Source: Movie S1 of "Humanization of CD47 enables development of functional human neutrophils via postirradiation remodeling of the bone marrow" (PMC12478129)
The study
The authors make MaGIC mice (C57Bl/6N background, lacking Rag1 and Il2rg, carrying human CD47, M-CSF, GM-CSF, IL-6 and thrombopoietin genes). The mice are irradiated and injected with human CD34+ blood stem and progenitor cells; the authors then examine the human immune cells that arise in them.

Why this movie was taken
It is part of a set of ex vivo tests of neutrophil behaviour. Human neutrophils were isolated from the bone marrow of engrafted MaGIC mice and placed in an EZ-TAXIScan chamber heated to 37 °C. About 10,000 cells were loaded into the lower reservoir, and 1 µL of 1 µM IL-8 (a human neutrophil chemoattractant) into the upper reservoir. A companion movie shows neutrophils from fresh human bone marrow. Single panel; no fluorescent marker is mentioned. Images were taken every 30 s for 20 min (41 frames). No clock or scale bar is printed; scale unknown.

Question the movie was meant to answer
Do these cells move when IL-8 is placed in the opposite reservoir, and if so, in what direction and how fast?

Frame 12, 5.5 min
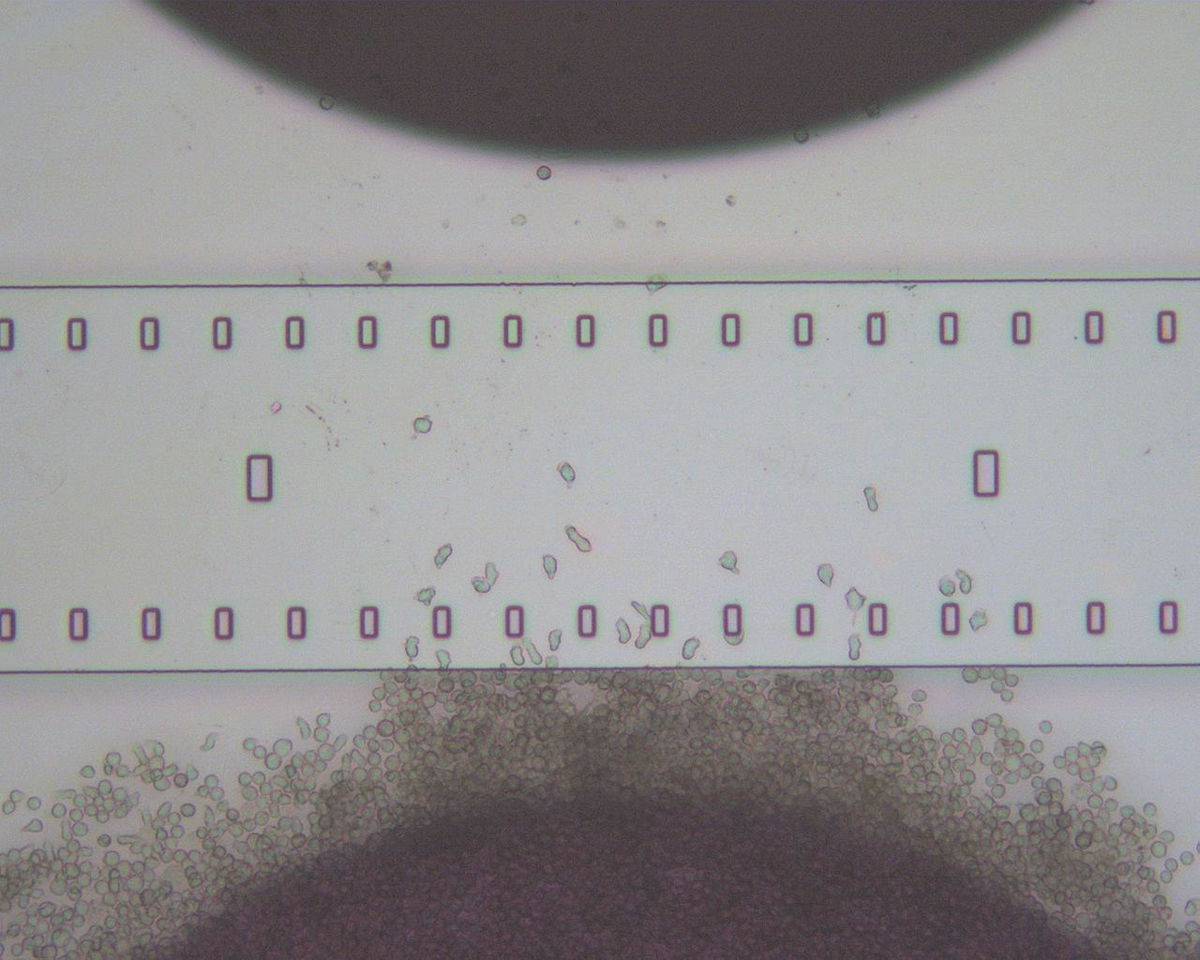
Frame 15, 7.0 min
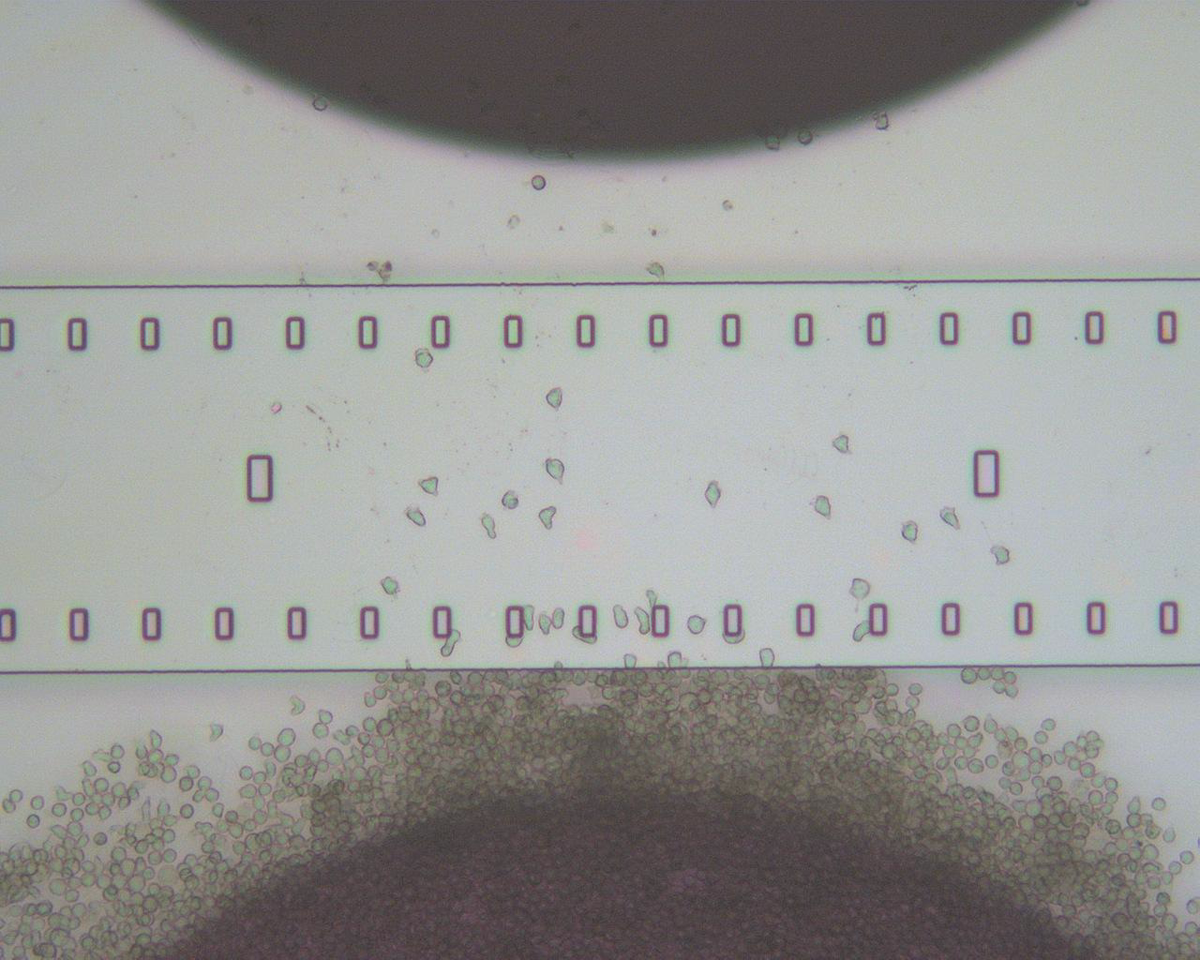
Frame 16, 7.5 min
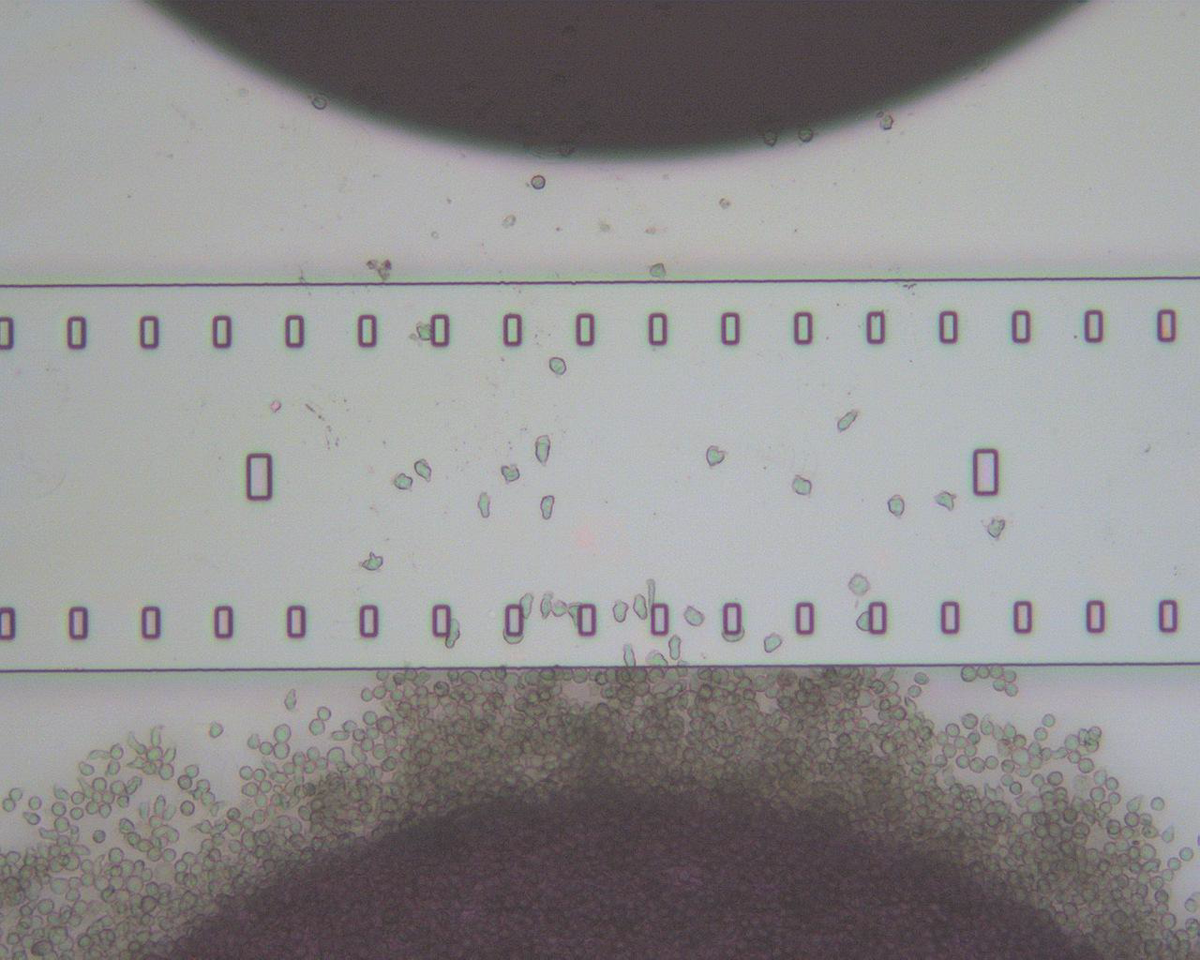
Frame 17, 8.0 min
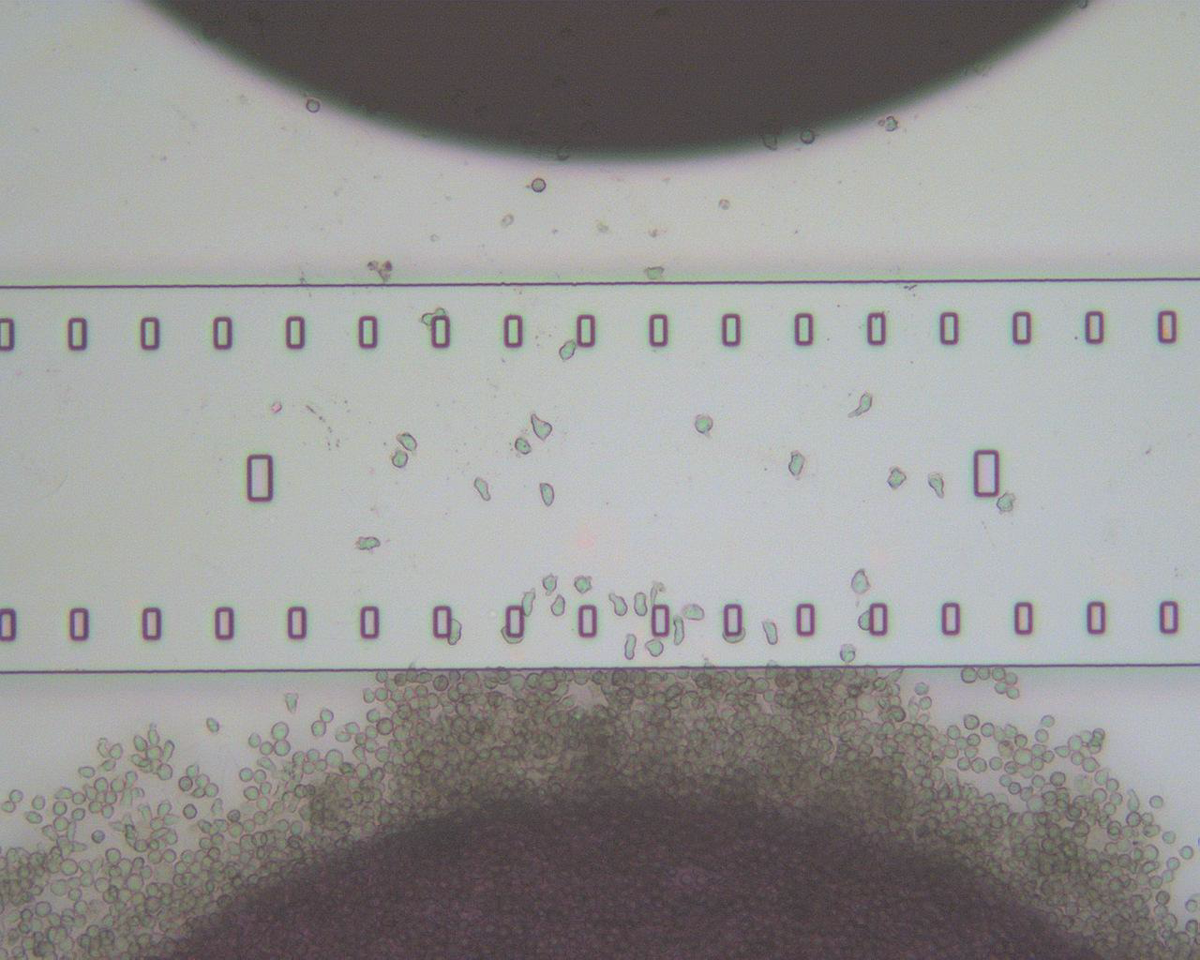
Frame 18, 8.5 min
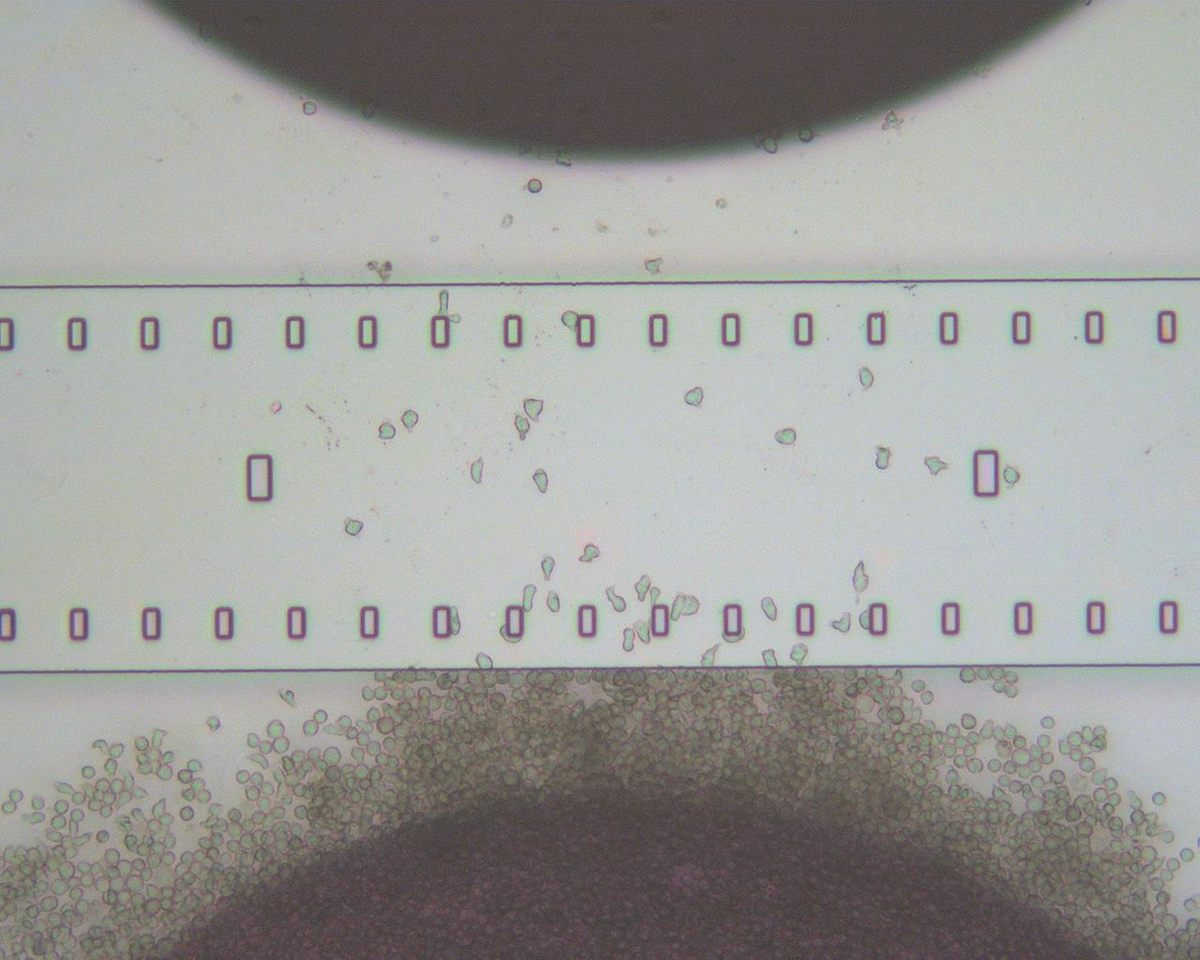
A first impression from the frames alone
Neutrophils slow sharply, and some round up, as soon as they leave the terrace on the IL-8 side. Seen: the leader crosses the terrace at about three cell diameters per minute, then nearly stops past the edge by 7 min. Later arrivals do the same, so by 20 min a loose population lies just beyond the edge and has not reached the rim. Some become round, and the leader later elongates and creeps again, so the state is reversible. Established: high uniform chemoattractant desensitises receptors, and some leukocyte crawling depends on confinement. Inference: the slowing goes with the place. Flatter gradient, lost confinement and receptor desensitisation all still fit.

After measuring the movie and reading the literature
Neutrophils brake at the chamber's far ledge
In both movies, every tracked human neutrophil that left the chamber's thin middle gap towards a chemical bait dropped at once to roughly a quarter to a third of its speed, probably because of the chamber's shape, though the cause was not tested.

The chamber holds neutrophils in a thin gap, the terrace, between two deeper spaces. The first reader saw cells slow on leaving it towards IL-8. The slowing is real; its cause cannot be tested here, because gap depth and IL-8 gradient change at the same line.

In Movie S1, 17 of 17 crossing cells slowed, from a median of 29 to 10 µm/min. In the fresh-marrow movie 9 of 9 did, from 30 to 9. The best-fitting step lies within 1 µm of the edge in both. The same analysis at false edges 90-150 µm back on the terrace finds no slowing (ratios 0.98-1.20), against 0.27 and 0.24 at the true edge. Crossings spread over 5.5-19 minutes, and crossing time did not predict later speed in S1. Place dominates.

It is not the whole story. Within 30-60 µm of the edge, still on the terrace, cells already slow to about 0.63-0.88 of their speed. One cell turned back and rounded up there. High IL-8 may therefore contribute.

Two details need correcting. In S1 cells do not stop: 14 of 17 gain more than 5 µm beyond the edge, though only 2 of 9 do in S2. Their 7 µm/min is modestly above passive bodies, some of which drift at up to 6. Nor do cells generally round up; aspect ratio is unchanged. What changes is footprint, smaller in 16 of 16 and 8 of 9 cells.

Footprint is the useful clue. In S2, cells in the loading-side deep space have the same small footprint as those on the IL-8 side, against a larger one on the terrace (256, 252, 397 px). The terrace squeezes cells. About eight mostly short tracks on the loading side, where IL-8 should be lowest, also crawl slowly, at 6-14 µm/min. Slow crawling thus does not require high IL-8, but these cells are few and may be less stimulated.

I favour geometry: freed from two-surface contact, neutrophils lose traction, while a flatter gradient loses their heading. Confinement as the main cause is inference, about 55%.

The paper reports speed and direction only; Fig. 4A tracks end at about terrace length, and the appendix adds only legends. The nearest paper, PMC6805013, shows confinement altering neutrophil-like cell motility; only this edge case in primary human cells is left as new. Practically, averaging tracks past the ledge would understate speed. As biology it is modest.

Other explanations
1. Flatter gradient as main cause: about 27%. For: directness collapses (S1 0.86 to 0.32, 15/17; S2 0.89 to 0.06, 9/9). Against: scalar speed also falls about fourfold in adjacent minutes (ratio 0.27); that cells in even IL-8 would stay faster is expectation, not measured here.
2. Receptor desensitisation or saturation by high IL-8 as main cause: about 13%. For: mild slowing over the last 30-60 µm of terrace in both movies; one S2 cell turned back and rounded up on the terrace (frames 28-41). Against: main step at the edge, no link to crossing time, slow crawling also on the low-IL-8 side. Receptors were not measured.
3. Crowding, or the ledge as an obstacle: about 3% as whole cause. For: S2 cells bunch at the ledge and 7/9 gain <=5 µm. Against: the S1 leader brakes alone; S1 speed remains 6-7 µm/min 25-60 µm beyond (few cells).
4. Tracking, selection, defocus or flow artefact: about 2%. Against: visible by eye, repeats, absent at false edges. Edge shading may trim footprint a little.

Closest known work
Nearest: PMC6805013 (passages opened): neutrophil-like HL-60 cells in chambers <5 µm high; confinement rescues polarity and movement of WAVE/Arp2/3-deficient cells, with rapid reversible changes on raising and lowering the roof. Same: confinement alters neutrophil motility. Different: mutants, fMLP, no cells crossing from thin to deep. Left as new: only the measured braking of primary human neutrophils at the TAXIScan far edge, in two movies.
PMC9618085 (passages): same group, chamber, 1 µM IL-8; speed and direction only.
PMC5374612 (passages): 260 µm channel, stable gradient inside; no exit slowing in passages read.
PMC5507070 (passages): recruitment to fMLP reservoirs plateaus over about 90 min; slower process.
PMC9630475 (passages): EZ-TAXIScan, uropod defect, no edge effect in passages read.
Not opened, abstracts in search only: PMC10309577, PMC9038224, PMC3084714.

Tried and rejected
Selection or analysis artefact: rejected by virtual edges at 90-150 µm (ratios 0.98-1.20 across both movies). Straight-line decline: fits worse than a step in both movies, but mild terrace slowing within 30-60 µm is real and retained. Elapsed time: no correlation. General rounding: aspect unchanged. Rim bodies as arrivals: excluded. Re-entry from deep space to terrace, which would test reversibility: no usable case; the S2 candidate turned back while on the terrace. A segmentation run returned no output, redone more lightly. Ten searches found no report of the edge effect.

